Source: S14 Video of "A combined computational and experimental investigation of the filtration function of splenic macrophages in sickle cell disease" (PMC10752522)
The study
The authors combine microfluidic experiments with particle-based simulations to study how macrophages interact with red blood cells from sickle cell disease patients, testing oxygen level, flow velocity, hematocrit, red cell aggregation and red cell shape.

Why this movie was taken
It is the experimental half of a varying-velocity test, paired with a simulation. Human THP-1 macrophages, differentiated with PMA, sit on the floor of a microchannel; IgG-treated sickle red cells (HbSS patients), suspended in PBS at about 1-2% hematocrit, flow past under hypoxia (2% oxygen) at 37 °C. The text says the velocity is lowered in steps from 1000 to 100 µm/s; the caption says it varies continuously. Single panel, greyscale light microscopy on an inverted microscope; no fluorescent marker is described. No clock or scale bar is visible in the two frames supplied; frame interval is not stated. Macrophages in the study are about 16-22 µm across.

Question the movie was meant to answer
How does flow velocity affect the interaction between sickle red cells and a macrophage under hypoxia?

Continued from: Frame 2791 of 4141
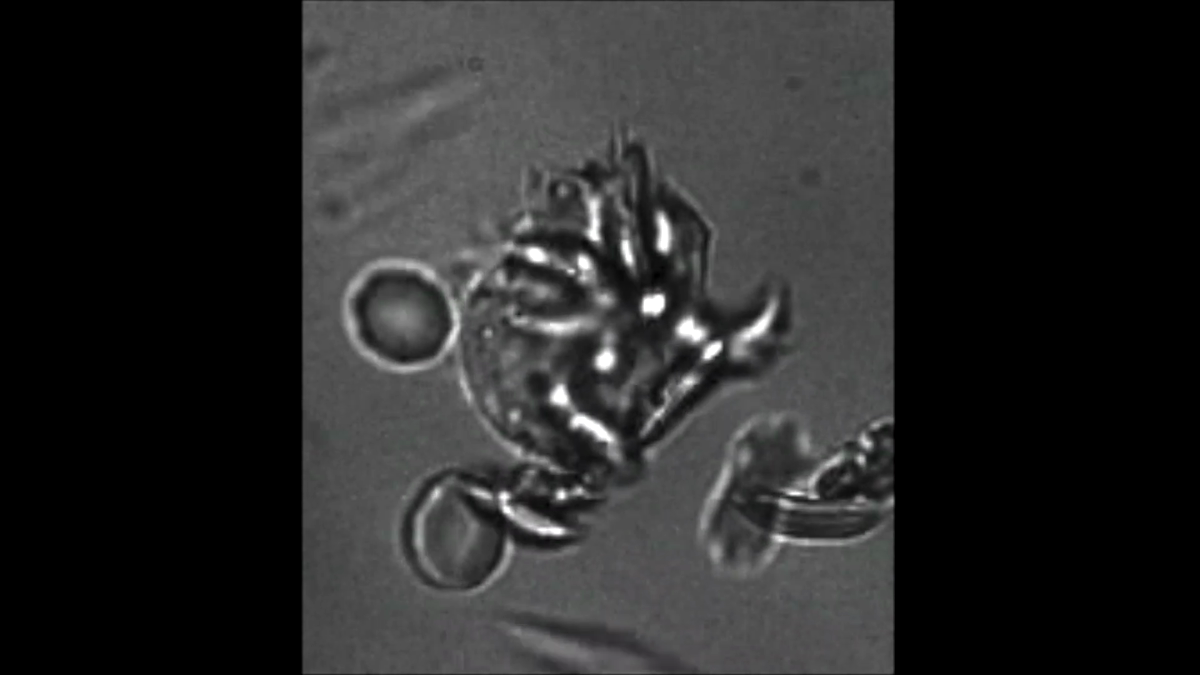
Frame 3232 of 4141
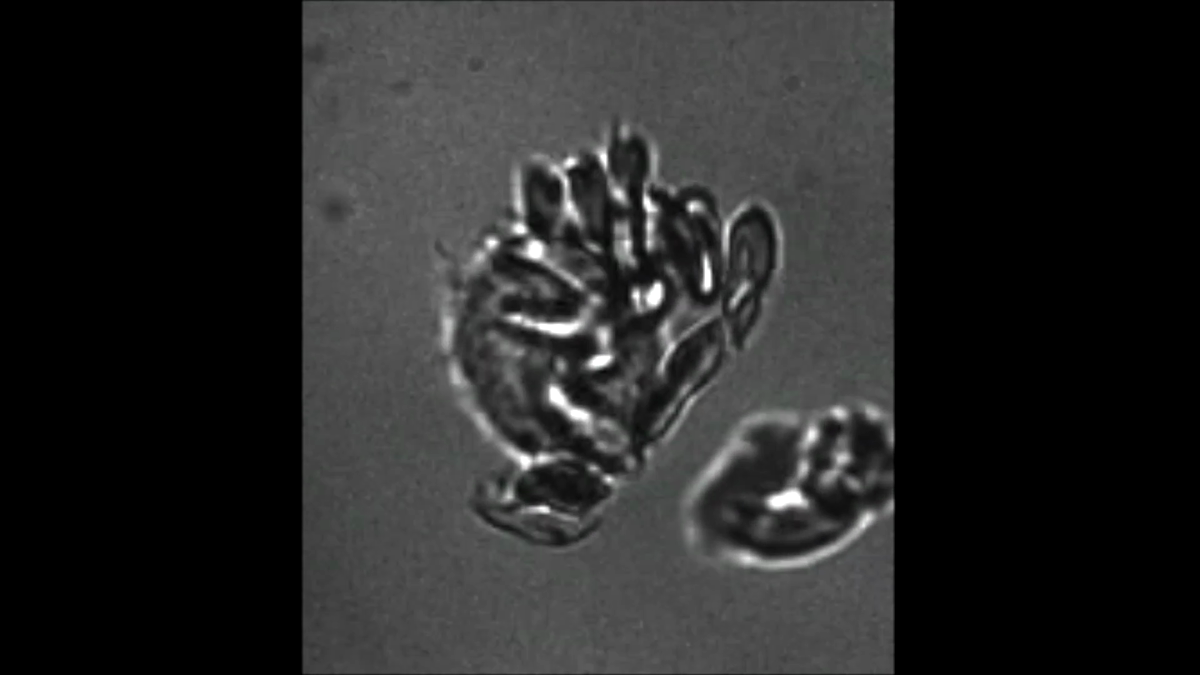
Faster flow has stripped the macrophage of its loose cells, yet it still gained two. The round cell turned edge-on and left, so I overstated its adhesion. The bowl-shaped cell then broke from the jagged companion, rolled along the downstream rim and was gone, leaving a thin cell behind. In between, two red cells arrived together and lodged at once, one against the flank and a pointed one at the third cell's tip by a narrow contact, probably cell to cell. Capture is therefore still possible at this speed when an incoming cell meets cells already held.

Afterwards the rosette barely changed while streaked cells passed and several struck the captures and glanced off. One dark cell settled on the bare downstream rim for about forty frames before leaving, so touching the macrophage does not ensure a lasting hold there. Bonds that remain now seem to match the drag.

The captures stand out as blunt fingers along one flank. The third cell stays anchored but has slowly broadened, probably by rolling its wider face into view. The clump of flat, curved and knobbly cells beside the rosette stays on the floor. The macrophage is still reshaping: fine threads on its downstream rim came and went, and a straight inner band appeared late. That band could be a membrane fold or an overlying red cell; engulfment remains unproven.

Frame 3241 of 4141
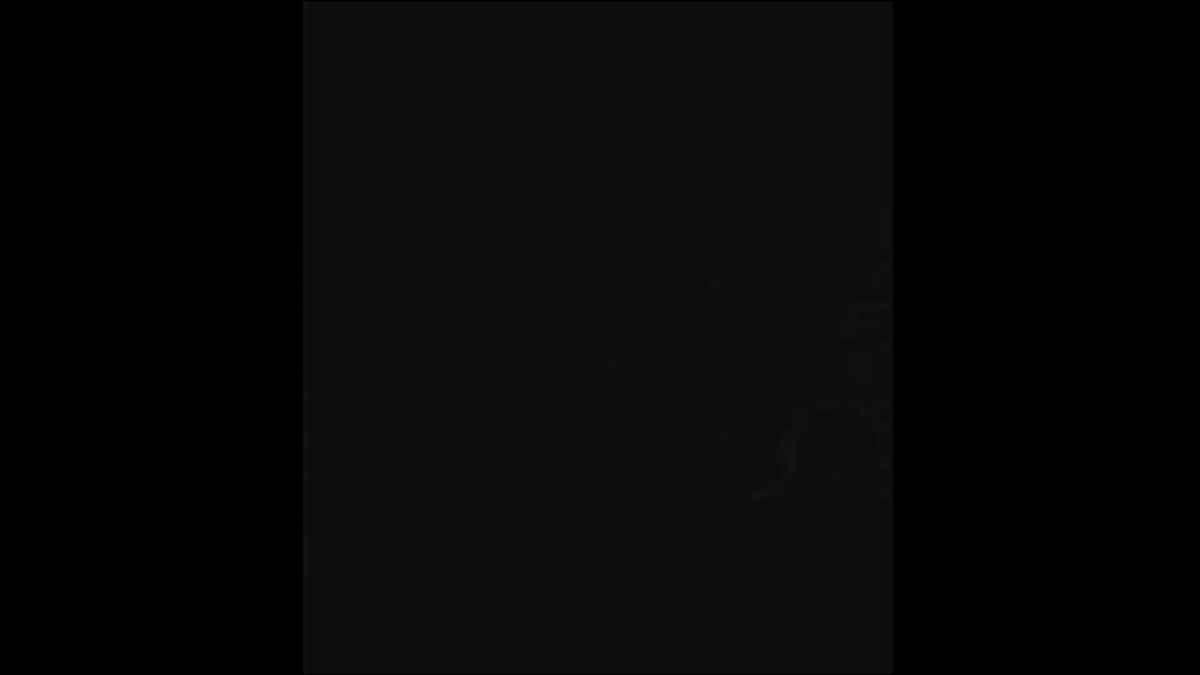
The macrophage and its captured red cells cannot be followed here, because the picture has gone almost completely black. In the last clear view the captures were still lodged along the upstream flank, and the third cell was still anchored at its tip. Cells do not lose all contrast together across a whole field within a few frames, so this is a loss of light or an edit in the recording, not detachment, lysis or uptake. The faint marks left in the dark follow the bright seam of the red-cell clump beside the macrophage, so the same field is probably still in view.

Bond strength, drag and engulfment cannot be judged across this gap. If the picture returns, time may have passed or the flow may have been changed, so each capture will have to be compared with the last clear view before its survival counts as firm adhesion. The earlier clearing of loose cells is a different matter, because it was recorded as a continuous acceleration with no interruption.

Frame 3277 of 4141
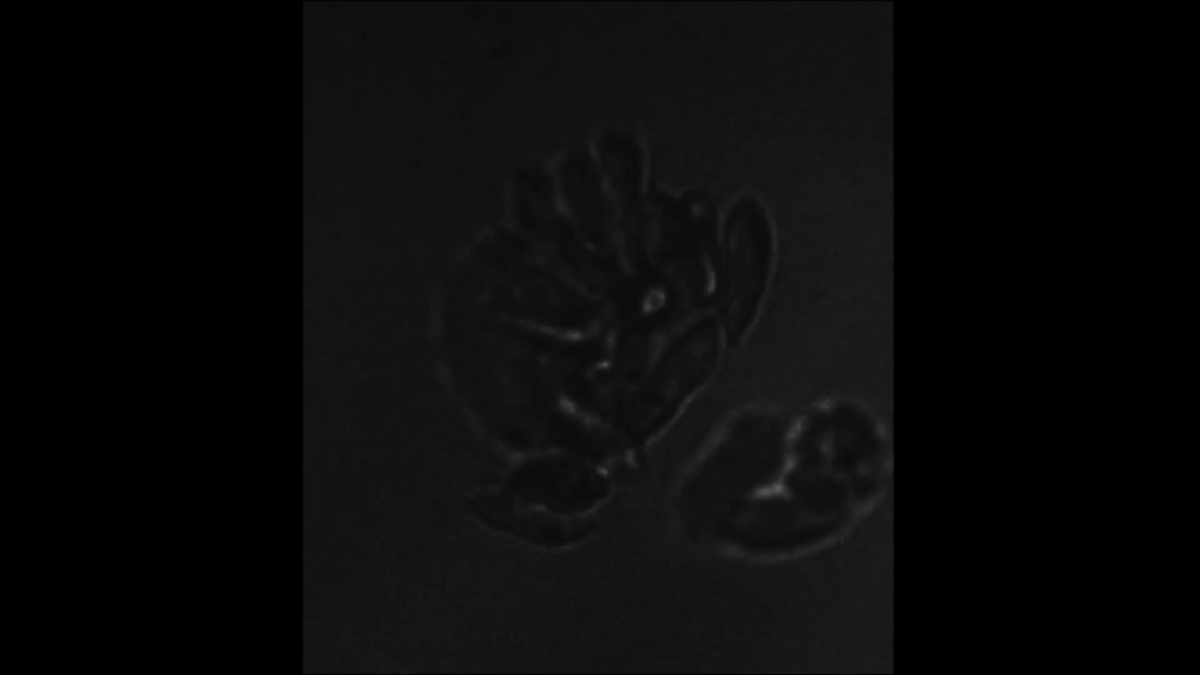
The macrophage has kept its captured red cells through the dark interval. As the light returns, three blunt cells radiate from the same flank, the third cell and the pair at its tip lie along the adjoining side, and the jagged companion with its thin partner sits against the far edge, all arranged as in the last clear view. None moves or detaches while the light grows. A whole rosette could hardly reassemble this way, so the attachments survived, although how long the interval lasted is unknown. The arrangement resembles the rosettes that IgG-coated red cells form on Fcγ receptor-bearing cells elsewhere, with some neighbours probably held by cell-to-cell contact.

Beside the rosette lies the same two-part clump, knobbly at one end and flat at the other. It is the group of red cells that gathered on the floor when the flow rose, so it is not another phagocyte.

No passing cell is discernible in the dim light, so drag cannot be judged. Bright inner bands may be membrane folds or overlapping red-cell edges; uptake remains unproven.

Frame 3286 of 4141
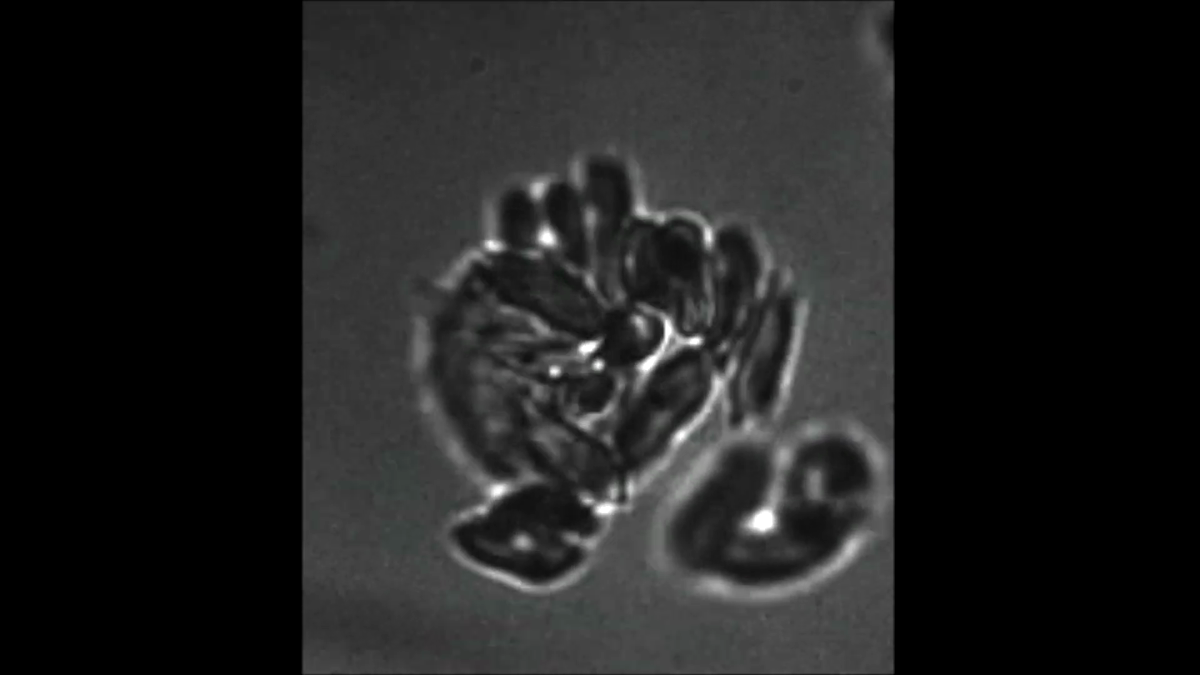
The macrophage is heavily loaded, with about ten elongated or rounded red cells against its rim or over its body. The light has returned, and the whole field has jumped sideways and changed focus, as if the stage and objective had been adjusted; the visible captures moved together and none was lost. This strengthens the rosette reading, since many IgG-coated cells fixed around one phagocyte suits Fcγ receptor binding, although some may cling only to neighbours.

On the far flank the pair at the third cell's tip now looks like a blunt cell with a thin, edge-on one beside it. With so few frames between, the new focus, or the pair splaying briefly as the field was disturbed, explains this better than a new capture.

Two dark, rounded bodies now stand out within the macrophage's outline, one bordered by a bright crescent. They could be red cells in phagosomes, but cells lying on top would look much the same, and they appear only with the new focus.

The jagged companion and its thin partner at the rim now merge into what looks like one folded cell. A blurred cell has appeared at the field's edge, but no streaks reveal the drag.

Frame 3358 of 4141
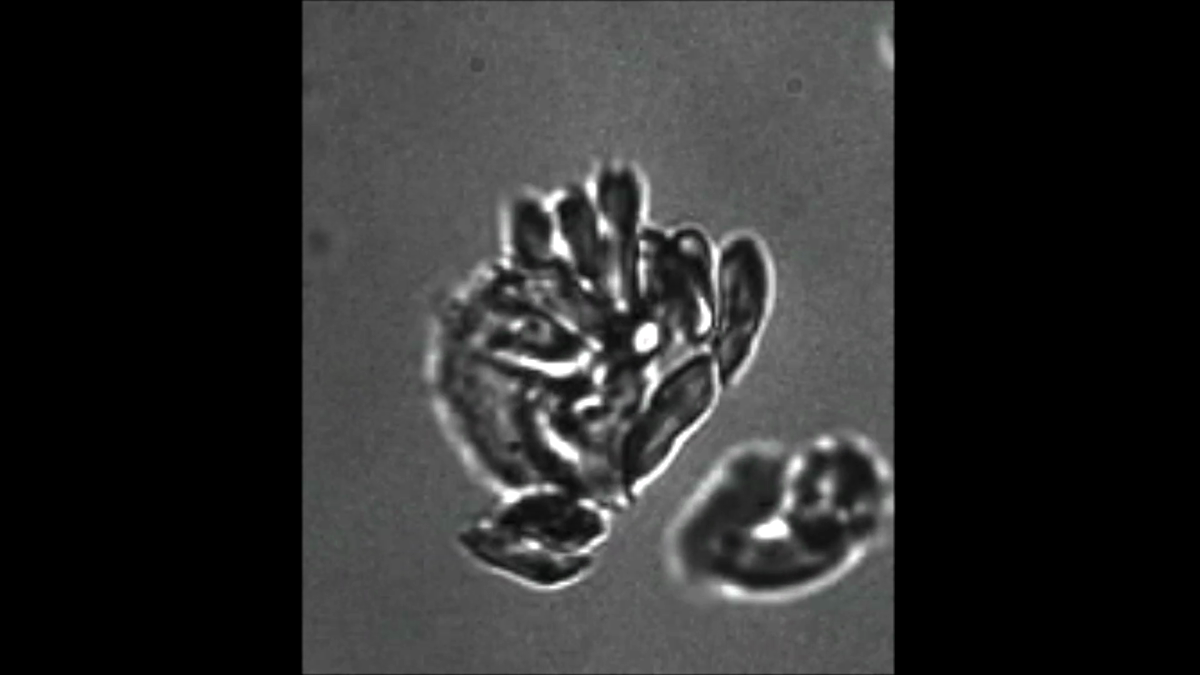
The macrophage's rosette now seems stable under continuing flow, with no new red cell joining it. An angular red cell appeared beside the longest of the three blunt cells and was soon gone, while its neighbours kept their places. It was blurred but not drawn into a streak, which suggests moderate speed or a path at another depth. With the flank already crowded, little bare macrophage membrane may be left there for IgG to reach Fcγ receptors, though a single pass cannot show saturation.

The early changes among the captures came as the whole field refocused step by step. The thin, edge-on cell on the far flank closed back into a broad oval with a pointed partner, joined by a narrow contact, just as before the dark interval. No cell was lost.

The two dark inner bodies gave way to bright spots and bands over the same frames. That weakens my phagosome suggestion, since overlying red-cell edges could look like this; no closed cup is visible.

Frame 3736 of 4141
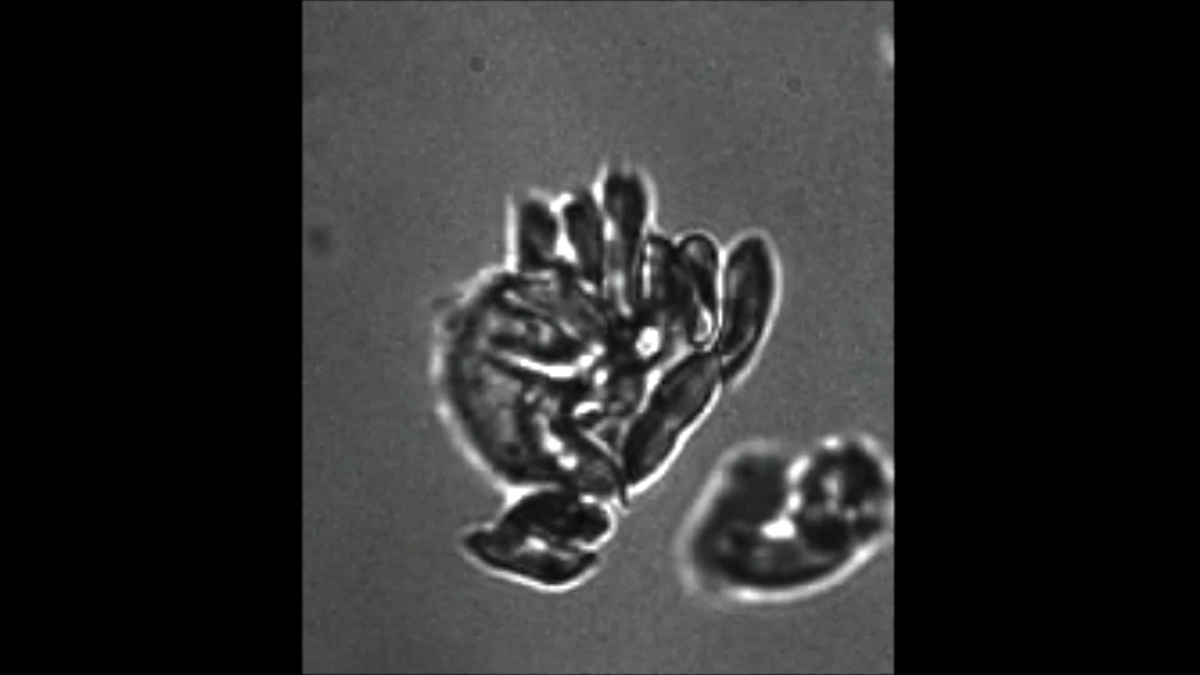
The macrophage keeps its whole rosette while other red cells still reach it and fail to stay. A crenated cell came to rest against the outer pair on the upstream side for a few frames and was soon gone. Later several more passed in quick succession, blurred or streaked, including one crossing between the rosette and its neighbour and one running along the outer cell. No capture broke away and none was added. Flow therefore continues, the remaining bonds withstand it, and the rosette's outer surface, made of other red cells, no longer traps well at this speed. Few cells arrive, so saturation is still not proven.

Beside the third cell's anchor, a thin dark spike gradually sharpened and now runs from within the macrophage's outline to a point just beyond the rim. It is probably a slender sickled cell tilting into view or a membrane fold, though a slow focus drift could contribute.

The oval outer cell and its neighbour overlapped at their tips, then narrowed to a finer junction, suggesting a flexible contact. Nearby, a bright curved band broke into beads, which could reflect membrane remodelling or shifting red-cell edges. No closed cup is visible, so uptake remains unproven.

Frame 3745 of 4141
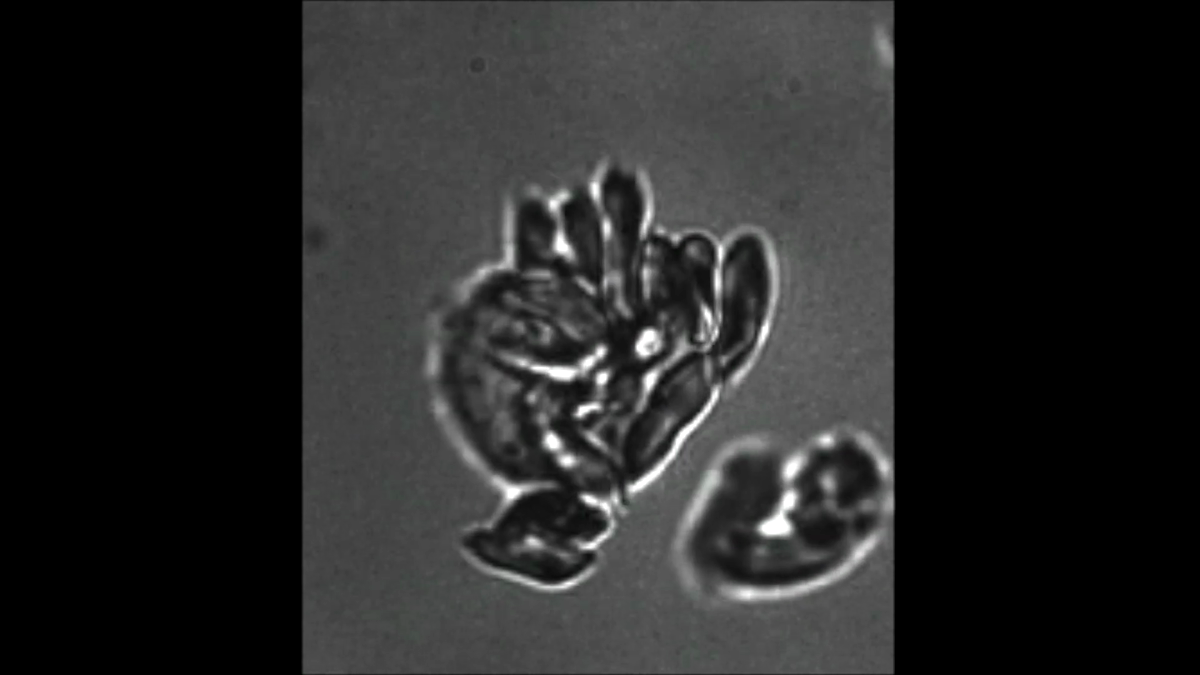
The macrophage keeps every captured red cell, with no capture, loss or visible uptake. The picture darkens by about an eighth in a single step, and the flat end of the neighbouring red-cell clump changes outline and shifts slightly relative to the rosette at the same moment. A change in the light or a gap in the recording explains such a joint step better than cell behaviour, so the time between these views may be longer than the frame count suggests. If time was skipped, the clump is yielding a little on the floor while the rosette stays nearly fixed, as firmer attachment to the macrophage would predict.

Where the third cell meets the outer one, their fine junction now appears as a short, paler strip bounded by thin lines, while both cells keep their places. This may be a different view of the same narrow contact, since the third cell's interior also lightened along its length. No passing cell is discernible, so the hold cannot be set against a known drag.

The dark spike persists near the third cell's anchor, which makes a real structure likelier but does not separate a sickled cell from a membrane fold.

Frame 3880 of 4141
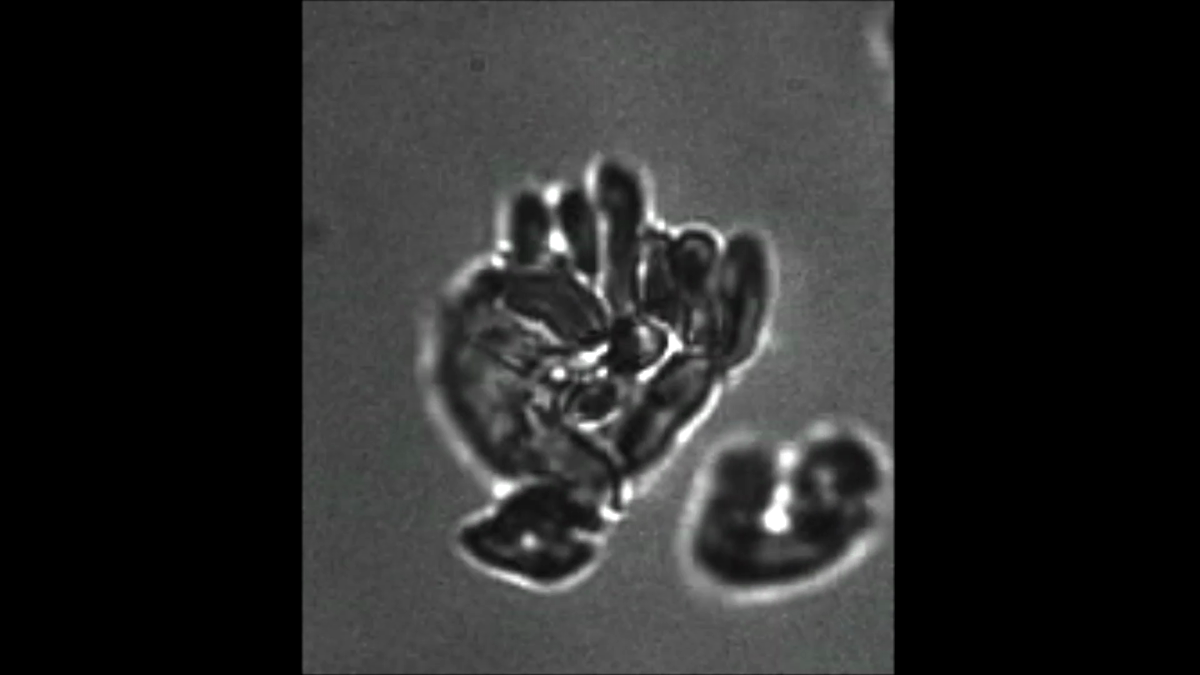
The macrophage keeps its whole rosette while flow continues past it, so the red cells are held rather than merely left undisturbed. One blurred cell appeared beside the jagged companion at the rim and was soon gone. Later another, drawn out into a broad streak, crossed beyond the three blunt cells, and no capture shifted or broke away. The streaked cell was well out of focus and may have been higher in the channel, where flow is faster, so the drag on the rosette itself remains uncertain.

Two dark, rounded bodies edged by bright crescents then reappeared within the macrophage's outline, step by step, as the whole field refocused. Their return at this focus suggests lasting objects at another depth, so their earlier disappearance was weak evidence against phagosomes. They could be engulfed red cells or cells lying over the macrophage; no cup was seen closing around them. The dark spike survives this refocusing, which strengthens the case for a real sickled cell or membrane fold.

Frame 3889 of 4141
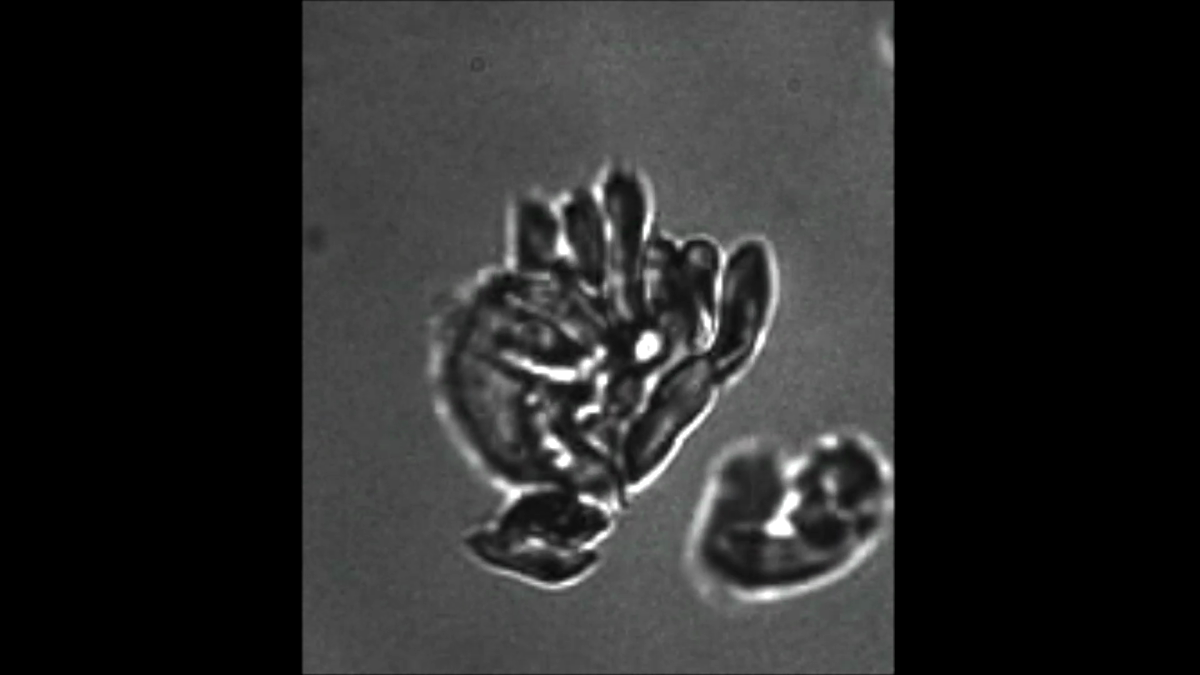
The macrophage keeps every captured red cell, and no capture, loss or new engulfment can be identified. The rosette and the neighbouring red-cell clump shift together by a small amount as the whole field refocuses within the first few frames, so this is not creep under flow. No passing cell crosses close by, so the drag remains unknown.

The refocusing does say something about the two dark bodies within the macrophage's outline. One is replaced by a compact bright spot and the other by a faint, grey rounded patch, as dense, light-bending objects may look when viewed at different depths. They are therefore probably lasting bodies, but whether they are red cells inside phagosomes or lying on the macrophage is still open.

The third cell and the outer cell again meet at a narrow, pinched junction, and both stay in place, so its paler look in between probably came from focus rather than from a change in the contact. The dark spike persists, still fitting a slender sickled cell or membrane fold.

